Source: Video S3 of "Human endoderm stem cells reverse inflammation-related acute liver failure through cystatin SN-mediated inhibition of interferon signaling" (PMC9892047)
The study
The authors transplant human endoderm stem cells (hEnSCs), made from the H9 embryonic stem cell line, into animals with drug-induced acute liver failure, and test what they do to liver injury and to liver immune cells.

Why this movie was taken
To watch the transplanted cells and host liver macrophages together in a living animal. Mice received D-galactosamine intraperitoneally 24 h before transplantation to induce liver failure. In anaesthetised mice, 1 million hEnSCs were injected into the portal vein and the liver was imaged by intravital confocal microscopy (20x objective) for about 1–3 h after transplantation. Green: EGFP, carried by the hEnSCs. Red: PE-labelled F4/80 antibody, staining Kupffer cells and monocyte-derived macrophages. The file shows several fields in turn, labelled by number (Field 1 first, Field 4 last). A time label is printed bottom right (2.5h in the first frame, 80 min in the last); whether it is elapsed time or the length of the recording is unclear. Frame interval and scale are not given. A companion movie shows embryonic stem cells instead.

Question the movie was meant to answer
How do the transplanted cells and the host macrophages behave, alone and relative to each other, in the injured liver?

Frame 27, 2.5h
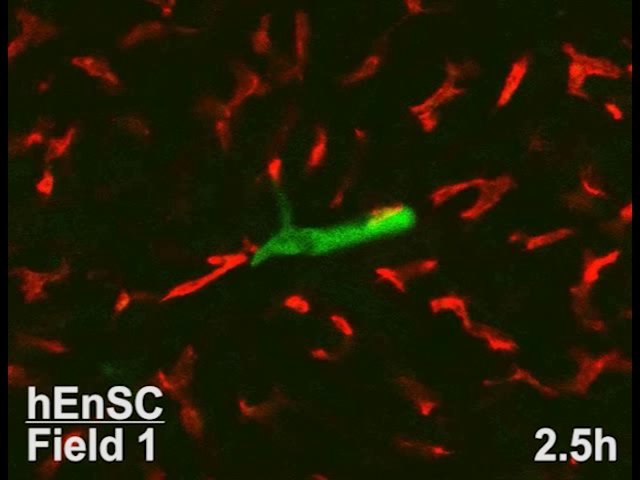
The dark ground here is mostly hepatocyte plates, unlabelled, threaded by sinusoids, narrow capillaries that carry portal blood toward the central vein. Kupffer cells normally sit inside these channels, anchored to the endothelium, where they sample blood and take up particles and damaged cells; monocyte-derived macrophages join them after injury. D-galactosamine depletes hepatocyte uridine nucleotides and blocks RNA synthesis, so these mice should have dying hepatocytes and activated macrophages (in rats it activates Kupffer cells, PMC2667169), though neither is labelled. Portal injection delivers human cells straight into this patrolled bed, and the movie tests whether they stay, move or change shape, and whether macrophages approach, ignore or engulf them.

At the start, F4/80-positive macrophages are spread through the tissue as separate elongated or branched cells, shaped like the sinusoids they occupy, with no obvious crowd around the graft. The EGFP-positive hEnSC material forms a long, smooth cylinder, blunt at one end and forked into thin arms at the other. It has probably been squeezed into a sinusoid and its branches. It is about ten hepatocyte-nucleus widths long and one and a half wide, which seems too much for one or two ordinary cells, so it is probably several cells in file or a small clump; a faint line across it may be one border. One macrophage overlaps its blunt end and others lie at the arm tips. That suggests contact, but a single optical plane cannot separate touching from overlying or early uptake.

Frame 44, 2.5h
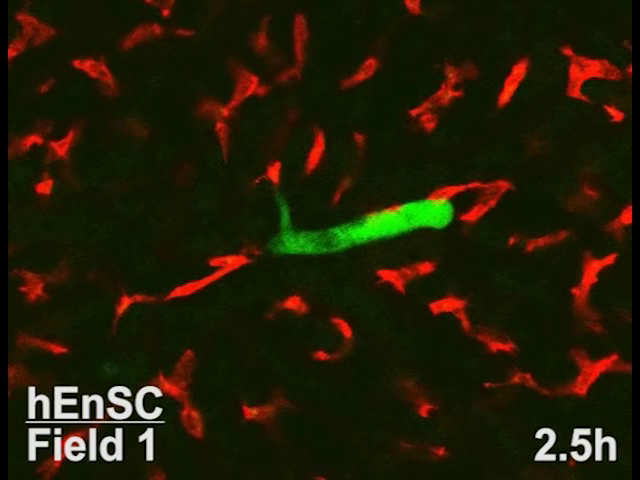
The hEnSC material is not lodged in place: it advances along its sinusoid, blunt end first, while its rear withdraws. The front moves quickly at first, then slows as it comes alongside the forked macrophage ahead. Behind, the lower arm retracts almost completely, but the side arm stays as a thin process, probably a trailing remnant in a branch vessel. The front becomes brighter and slightly bulbous, consistent with cytoplasm shifting forward, although focus could contribute.

Confined cells can move this way when cortical actomyosin contracts the rear and pressure drives a rounded front forward. Portal blood pushing a soft cell would look similar, so active crawling is unproven.

The macrophages largely hold position, and the hEnSC material comes to the forked one rather than the reverse. The macrophage that overlapped the blunt end now lies along its flank as the graft slides past, which favours wall-side contact over engulfment.

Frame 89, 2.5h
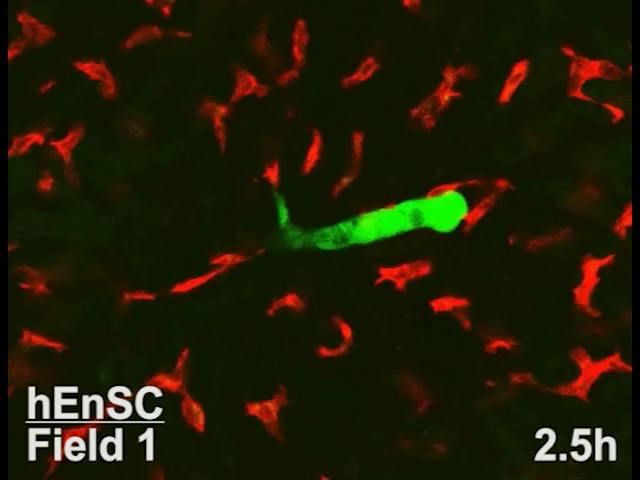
The hEnSC material has nearly stalled against the forked macrophage. After one short forward push, its front swells into a smooth bulb between the macrophage's two arms, with a slight neck behind, and then barely advances. A pressure-driven front widening beyond a tight spot would look like this; the macrophage or the vessel wall could be the obstacle.

Behind it, the lower rear tip withdraws further and the junction with the side arm dims, while the arm itself persists. Material is probably still being drawn forward, leaving a thin tether, though a focus shift could contribute to the dimming. A fairly abrupt step from bright front to dim rear may mark a border between cells in the file. The dark round area behind the bulb excludes EGFP and moves forward with the bulb, then stops when it does, so it belongs to the graft or travels with it; a vacuole or an indentation by another cell is possible, but its identity is unproven.

The forked macrophage now borders the bulb closely, with slight signal overlap at its edge, but neither wraps it nor removes EGFP. Other macrophages stay in place and none are visibly recruited.

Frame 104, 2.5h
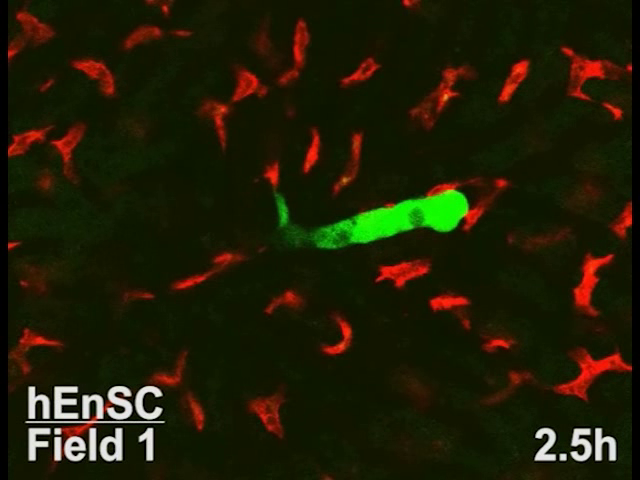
The hEnSC material is now essentially parked. Its bulb stays against the forked macrophage without gaining ground, and the dark round area behind it also holds position, so there is little sign of bulk flow through the front half. The push has either lost its driving force or met an obstacle it cannot pass.

The rear changes only slowly: the junction with the side arm fades further, leaving a more sharply defined end to the main body, while the arm persists. The link may be thinning as cytoplasm drains forward. However, several macrophages well away from the graft, especially behind it, thin or dim over the same period, so a small focus drift probably explains part of this, and separation is not shown.

The forked macrophage keeps its arms along the bulb without closing around it. Two macrophages not touching the graft show small spots in the EGFP channel. These could be ingested fragments, but autofluorescent lysosomes are equally plausible, and no transfer from the graft was seen.

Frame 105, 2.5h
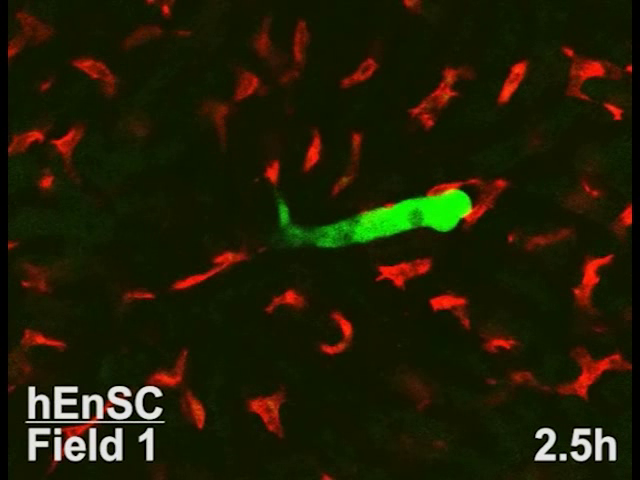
The hEnSC material is still in contact with the forked macrophage but sits slightly further into its fork. The whole field changes depth and position in one step here, so an unrecorded stretch of time probably separates this view from the last. Measured against neighbouring macrophages, the tip gained about one-seventh of the graft's width across that break, more than in the whole previous interval, so a slow advance probably continued. The EGFP-excluding area behind the bulb did not move with it, which points to the tip pushing forward rather than the whole graft sliding.

The side arm's junction is visible again and joins the main body continuously. Its earlier fading was therefore probably mostly focus, since macrophages across the field also brighten or dim without travelling, and material is not clearly draining forward.

At the bulb, the forked macrophage shows a slightly wider rim of overlap along both arms. The membranes may be pressed more closely together, but the same depth change could produce this, and the macrophage neither closes around the bulb nor takes EGFP from it. The small EGFP-channel spots in the two distant macrophages dim with the same step, so their loss says nothing about whether they are ingested material. No macrophage visibly migrates toward the graft.

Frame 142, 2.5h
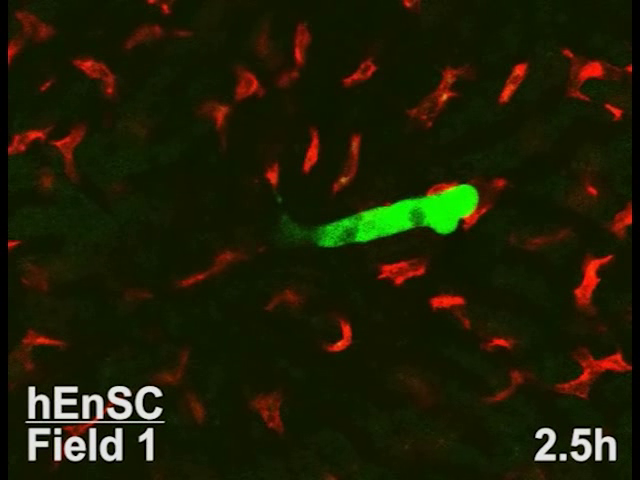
The hEnSC material has started to push forward again, in a lopsided way. The part of the bulb inside the macrophage's fork advances slowly toward the crotch, while the part outside stays behind as a second lobe, leaving a notch beside the macrophage's lower arm. A soft, pressurised front dividing around an obstacle, such as the macrophage or a vessel branch point, would take this shape. Active protrusion and blood pressure both remain possible.

At the rear, the side arm shortens and thins stepwise to a faint, beaded thread, and its junction fades to a haze. The main body behind the front brightens, so cytoplasm may be withdrawing into it. However, macrophages behind the graft dim while some beyond the side arm brighten, so a tilted focus shift contributes, and detachment is unproven.

The forked macrophage stays put. Its visible arms shrink where the bulb covers them, which fits displacement or overlap more than engulfment, and no other macrophage approaches.

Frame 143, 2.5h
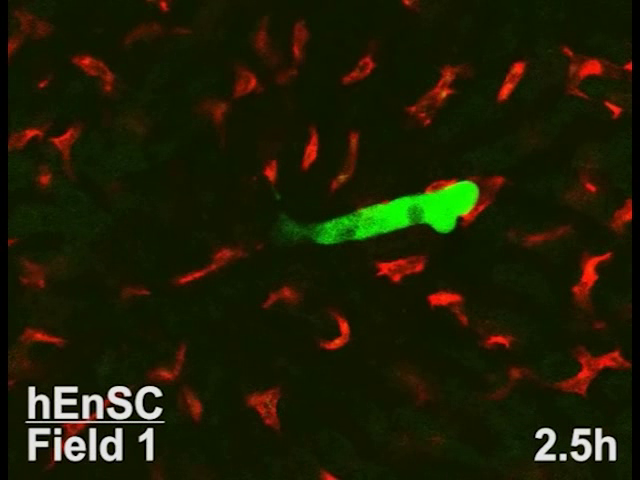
The hEnSC material has pushed a little further into the macrophage's fork while its rear stays put. The whole field shifts and changes depth in one step here, so this is probably another break in the recording and the rate of advance is unknown. Measured against neighbouring macrophages, the rear end and the EGFP-excluding area hardly move, while the lobe in the fork gains about one-tenth of the graft's width toward the crotch. The outer lobe also looks slightly more prominent, deepening the notch between them. Local extension without rear retraction suggests that pressure or protrusion is reshaping the tip rather than carrying the whole graft forward. The notch probably marks something that resists, such as the macrophage's arm or a vessel branch point.

Behind the front, EGFP becomes slightly dimmer and more mottled, and less of the side arm's thread is visible. Cytoplasm could have shifted forward, but the change of depth may explain much of this.

The forked macrophage's body is clearer beyond the tip, now bordering it on both sides and ahead. It cups the graft in this plane, but its arms have not closed behind the lobe, so engulfment is not shown. No other macrophage approaches.

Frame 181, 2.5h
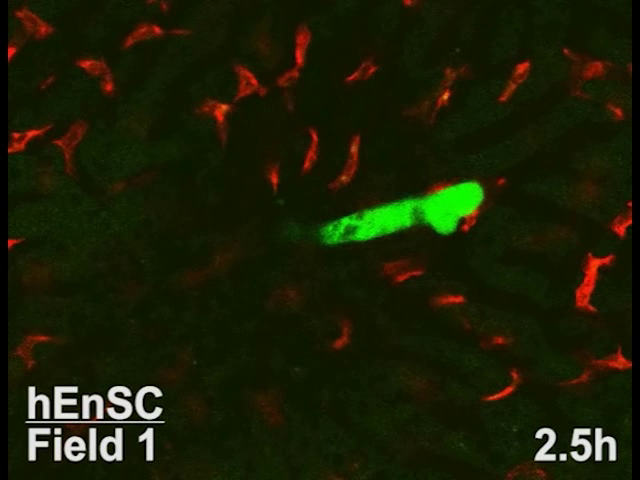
The hEnSC material stays lodged, and most of what changes here is probably the depth of the optical section rather than cell behaviour. Early in the interval, macrophages behind and below the graft fade while others sharpen in place. The graft's tip, rear end and EGFP-excluding area all edge slightly forward, but a neighbouring macrophage moves by a similar amount in the same direction. This is therefore mainly shared tissue movement, and any advance of the graft itself is too small to establish. The movement then almost stops.

The forked macrophage's body ahead of the tip fades in the same early phase, leaving its upper rim, a piece in the notch and a small fragment beyond the tip. This is more likely loss from the plane than retreat, and the earlier "cup" was therefore only one slice of the contact. The notch persists at this new depth, with macrophage still in it, which supports a real local obstacle. EGFP is not visibly lost at the front, arguing against rapid uptake.

At the rear, the haze and side arm are almost gone, but retraction cannot be separated from defocus.

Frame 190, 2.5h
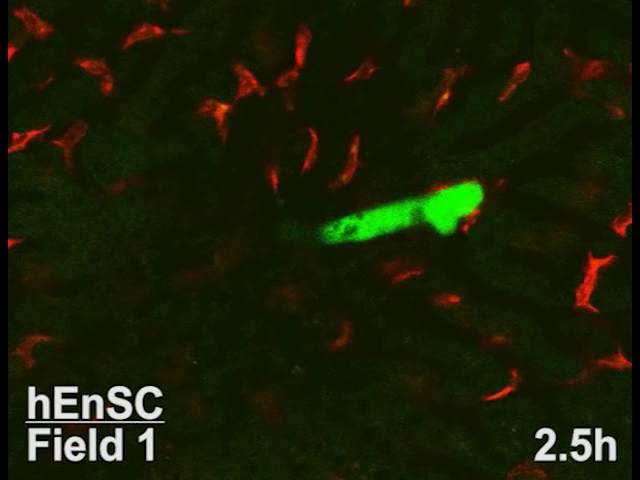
The hEnSC material has stopped travelling. Its rear end and the neck behind the front stay in place, and the tip gains no clear ground, so the earlier advance has not resumed. The dim band across the neck also persists. It could be a boundary between cells in file or a constriction, and the EGFP signal alone cannot decide.

The small change is at the contact. Macrophage signal in the notch gradually spreads along the underside of the front lobe, with a thin overlap at its edge, and the lobe's lower margin flattens slightly. The macrophage may be pressing more closely against the graft or extending a thin process along it. However, several macrophages below and behind the graft fade in place over the same period, so a continuing focus drift could expose a different slice of an unchanged contact.

The graft's bulk EGFP remains bright and no fragment separates from it, so the movie shows sustained close apposition, not engulfment. No other macrophage moves in.

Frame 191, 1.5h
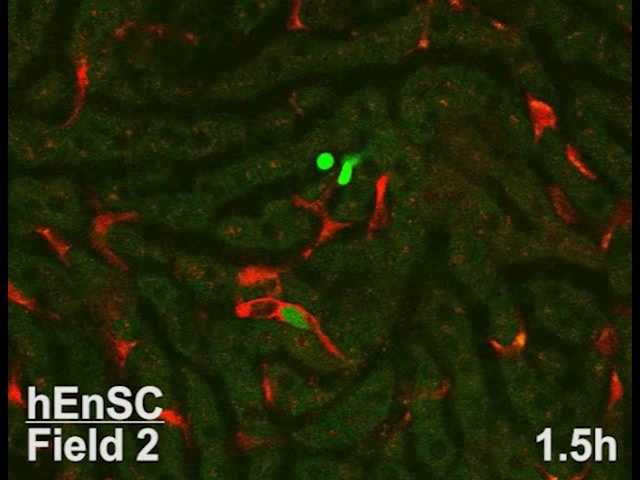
This is a different field, so it does not continue the first graft's story. Here hEnSC material appears as small pieces, and one macrophage probably already holds or cups some of it. An elongated F4/80-positive cell borders an oval EGFP body on most sides, leaving the lower side bare, next to a second outlined compartment without EGFP. This fits a partly closed or obliquely cut phagosome better than the side-by-side contact in Field 1. The empty compartment could be another vacuole, the nucleus, or a gap between processes.

The oval's EGFP is much dimmer than the free pieces. EGFP loses fluorescence in acid, so phagosome acidification or digestion could explain this, as could a leaky cell or a different depth. Uptake itself was not seen.

Nearby, a bright, smooth sphere and a short rod with a blurred tail lie close to a branched macrophage's process without being wrapped. Both are far smaller than the first graft, but the sphere is slightly wider than nearby hepatocyte nuclei, so it could be a small rounded cell as well as a fragment or bleb. A distant macrophage has a mixed-signal spot, which may be ingested material or autofluorescence; hepatocytes here carry similar mixed-signal granules with no graft beside them, which favours autofluorescence.

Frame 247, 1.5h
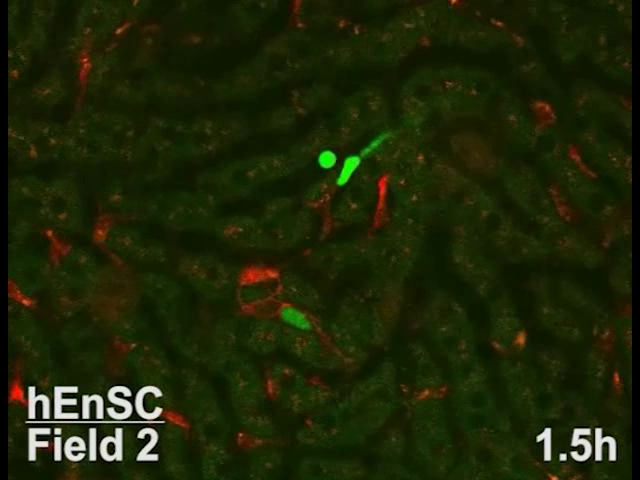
The macrophage and its oval EGFP body stay together in place, with no sign that digestion is progressing. The body keeps its size and brightness almost unchanged, which argues against rapid acid quenching or breakdown over this interval. Its F4/80 border fades by about half on nearly every side, as other macrophages in the field also dim, so this is probably a depth change or PE bleaching rather than the macrophage letting go. The lower side remains bare, as it was at the start, so partial cupping and side-by-side contact are both still possible.

The rod moves back before it moves forward. Its leading end first draws away from the branched macrophage while the rod widens into a wedge, then reverses and advances to about where it began. Its blurred tail meanwhile resolves into a long strand with a narrowing between them, so the rod is probably part of a longer hEnSC process or cell lying along a sinusoid. A reversal fits contraction and re-extension, or fluctuating flow, better than a steady push, though a changing optical section could contribute. The sphere stays round and separate.

Small F4/80-positive bodies appear for a frame or two, one round and in a sinusoid close to the macrophage with the oval body. They are probably labelled cells or particles carried by blood, so some flow persists. No resident macrophage moves in to take the rod or sphere.

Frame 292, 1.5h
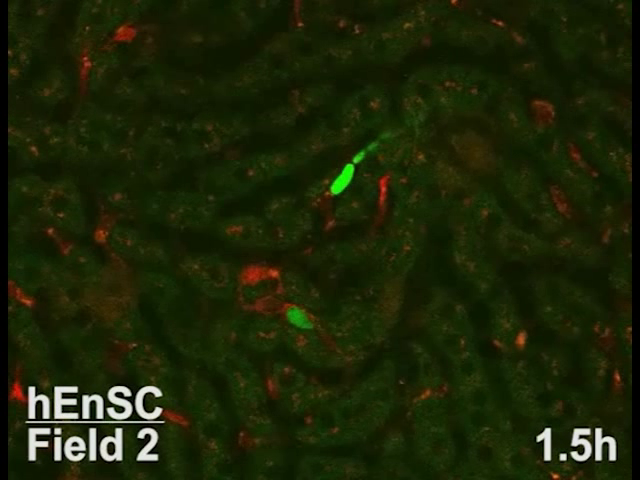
The rod-shaped hEnSC piece continues along its channel toward the branched macrophage, then stalls with its leading end at that macrophage's tip, where mixed-signal granules lie. The macrophage again holds position. Behind the rod, the strand narrows at a sharp neck and becomes beaded. A process under tension or starting to break up would look like this, but focus contributes and no bead separates. Contraction and blood flow both remain possible drivers.

The free sphere flattens, turns irregular, dims in place and disappears while the adjacent rod stays bright. No F4/80 signal surrounds it, so visible phagocytosis does not explain the loss. It may have left the optical plane, or lysed and leaked EGFP.

The oval body remains beside its macrophage, becoming shorter late on at the end nearest the macrophage's main body. This could be compression, partial uptake or a new section, and its EGFP persists.

Far from the graft, late in the interval, an F4/80-positive cell becomes visible beside an elongated macrophage, stretches along a sinusoid and draws its rear forward, ending rounded about two hepatocyte-nucleus widths further on. It is travelling in the plane, as a crawling monocyte or macrophage would, but not clearly toward hEnSC material. A round F4/80-positive body that appears for a few frames elsewhere is probably a cell or particle passing in blood. Macrophage-lineage cells here are therefore not all stationary.

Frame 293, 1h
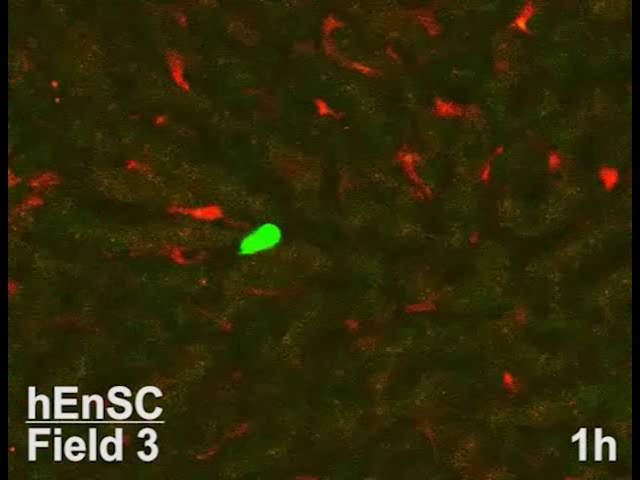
This is another field, so the last view's cells are not being followed. Here the hEnSC material is one compact teardrop, broad and rounded at one end and drawn to a short point at the other, and it is probably a single cell or large cell piece. A cell moving with a pressurised front and a narrow trailing rear would have this outline, but so would a soft cell pressed by flow into a tapering sinusoid. One view cannot give its direction, and the EGFP is too saturated to show internal structure.

The F4/80-positive macrophages are scattered, elongated or branched, and do not crowd around the graft. The nearest one extends a thin, faint process toward the teardrop's upper flank, ending close to it, and a curved macrophage lies beyond the pointed end. Neither overlaps or wraps the graft in this plane, so no uptake is evident. The process may be probing the graft, or may simply follow the vessel.

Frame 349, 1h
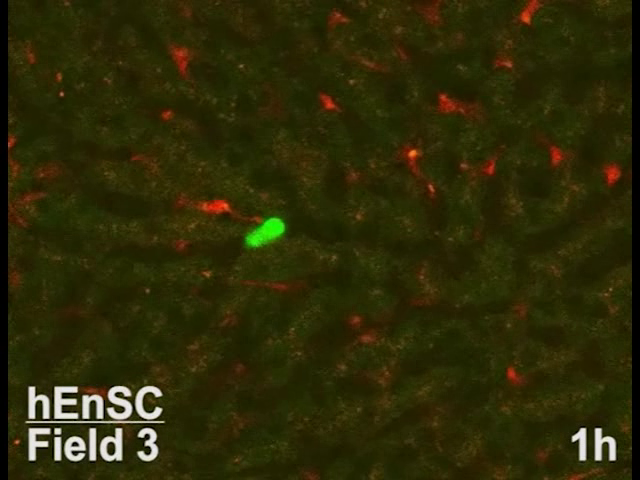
The hEnSC stays lodged at the same site while a nearby macrophage reaches out to it and appears to shift toward it. Most of the apparent movement of the graft is shared with the surrounding tissue. After allowing for that, its rounded end holds position and only its narrow end changes: the point gradually becomes blunt, a faint waist appears behind the rounded end, and EGFP there turns dimmer and grainier. The cell may be drawing in a short tail, but a new optical section through a tapering cell would look the same.

The macrophage's thin process lengthens gradually until its brightened tip meets the graft's upper flank, an advance of about half the graft's width. The front of its cell body also edges the same way by about a quarter of that width. Smooth, one-directional movement toward a stationary target looks like a probing approach, and this is the clearest macrophage response to a graft so far. Yet many other macrophages dim, including the curved one beyond the narrow end, which nearly disappears, so a slanted cell passing through a changing plane could imitate some of it. The process touches or overlies the edge without spreading around it, and the bright rounded end shows no sign of EGFP loss or uptake. No other macrophage approaches.

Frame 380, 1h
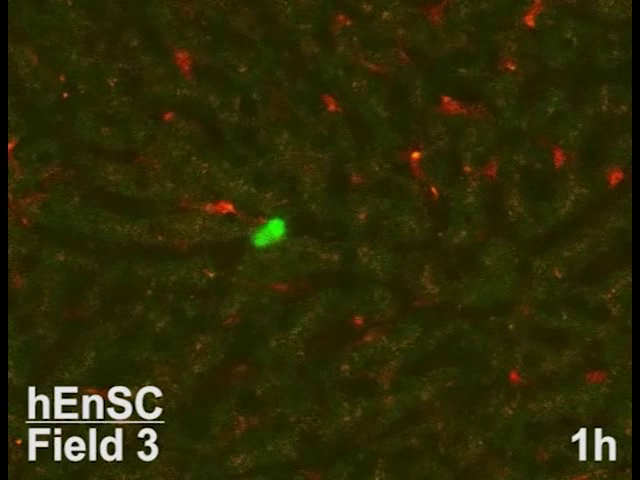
The hEnSC stays lodged beside the same macrophage, but its visible profile shortens further. After allowing for a small shared tissue shift, its rounded end holds position while its narrow end draws in gradually, leaving a compact, notched body. Contraction of the rear could round the cell up this way. However, EGFP now looks grainy even at the rounded end, and the macrophage below the graft fades to a short stub, so a change of optical section probably explains much of it.

The contacting macrophage keeps its process at the graft's upper flank without extending around it, while the front of its body edges slightly closer. That supports a maintained, slowly tightening contact, not progressing uptake.

Bright F4/80-positive bodies flash up at several sites far from the graft, each for only a few views, within and near the end of the interval. They are probably labelled cells or particles swept past by blood during scanning, which explains the striped look of one and suggests that some sinusoids are still perfused. None shows recruitment. A distant macrophage retains mixed-signal spots, which could be ingested material or autofluorescence.

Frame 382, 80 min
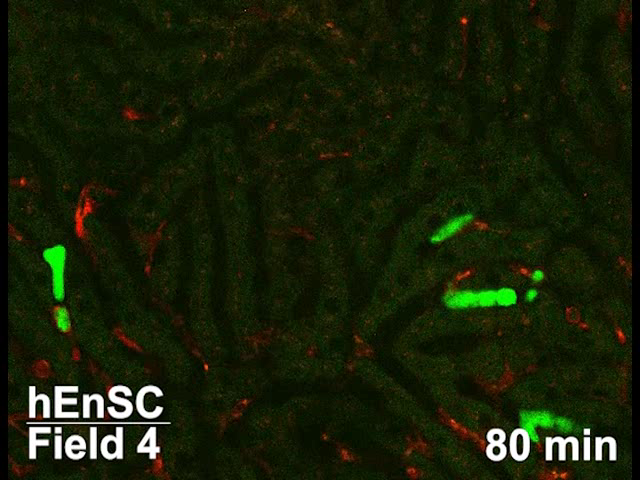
This is another field, so nothing carries over from the last graft. Here several pieces of hEnSC material lie in the same region, most of them moulded to the narrow, dark sinusoids: a spindle, a club with a flared end, a forked piece, and a long cylinder with rounded segments. The segments could be cells packed in file or one cell constricting into beads. Two small, smooth bodies beyond the cylinder's rounded end are probably blebs or fragments, though their shedding was not seen.

Macrophages touch or closely approach several pieces, at the spindle's tip, near the cylinder's blurred end and beside one small body, but do not wrap them in this plane. The best candidate for uptake is the dimmer oval body below the club, which has F4/80 signal along its upper end and side. It may be a cupped or ingested fragment, but a macrophage lying alongside is possible. Two ring-shaped F4/80 profiles elsewhere hold no EGFP, so they may be macrophages around vacuoles or unlabelled cells.

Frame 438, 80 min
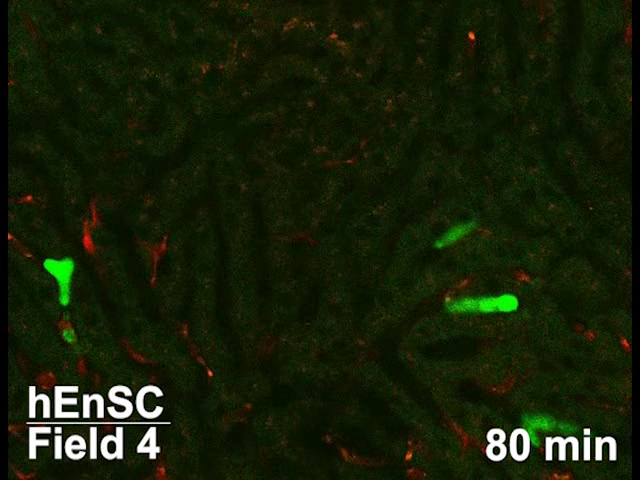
The hEnSC pieces stay lodged in their sinusoids, and tissue drift carries them together with the nearby macrophages, so none is clearly migrating. The club's flared end broadens into two lobes while its stalk shortens by about a quarter. A soft cell spreading into both arms of a vessel fork would do this, but a deeper or shallower cut through a branched cell would look similar.

The cylinder keeps nearly its full length and bulbous end while its segments become less distinct, which gives no support to active break-up into beads. The two small bodies beyond it fade in place, first the one nearer the cylinder, then the one beside a macrophage. That macrophage neither wraps nor visibly ingests its neighbour. Lysis or acid quenching after uptake is possible, but the spindle, the forked piece and many macrophages also dim, so a shift in optical plane is more likely. Late on, a mixed-signal spot forms at the cylinder's blurred end, beside the macrophage there.

The oval body below the club changes most. Early on its upper part loses EGFP and F4/80 signal takes its place, leaving a rounder, dimmer remnant, and a faint, small EGFP body appears between it and the club's stalk. A macrophage taking up or digesting part of it would look like this, but the abrupt start coincides with a shift of the whole field, so a new section is equally possible. Far from the grafts, a labelled cell or particle appears abruptly and shrinks from view, without approaching any hEnSC material.

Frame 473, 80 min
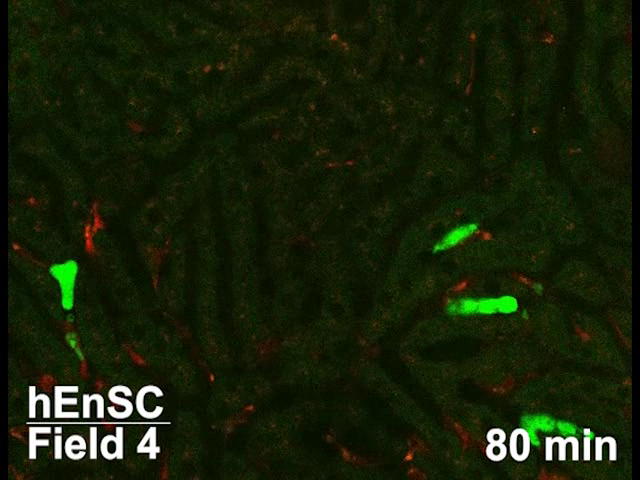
The hEnSC pieces stay lodged in their sinusoids, and several earlier changes partly reverse, as expected if the optical section is returning toward its previous depth. The spindle regains nearly all its brightness, the cylinder's segments become distinct again, and the club's flared end narrows a little while its stalk lengthens, so its earlier spread into a vessel fork was probably at least partly a sectioning effect. Both small bodies beyond the cylinder reappear near their former sites, but much dimmer and smaller than at first. They were therefore not wholly destroyed, though partial loss of EGFP or a small shift in depth cannot be separated. The one beside the macrophage remains unwrapped.

The oval body below the club keeps some EGFP but becomes mottled, with a dark centre, and its tapering tail brightens steadily until it reaches the F4/80 signal below, with macrophage signal still at its upper end. The tail does not reverse with the other changes. It may be a stretched hEnSC fragment between macrophage processes, or EGFP material moving within one elongated macrophage; uptake remains open.

F4/80 signal also spreads at the cylinder's blurred end, is strongest early in this interval and stays raised afterwards. The neighbouring macrophage may be extending over that end, but the plane is changing and no wrapping follows. The macrophage at the spindle's tip stays in contact without wrapping it. Brief F4/80 flashes away from the grafts suggest continuing blood flow, and no cell visibly travels to a graft.

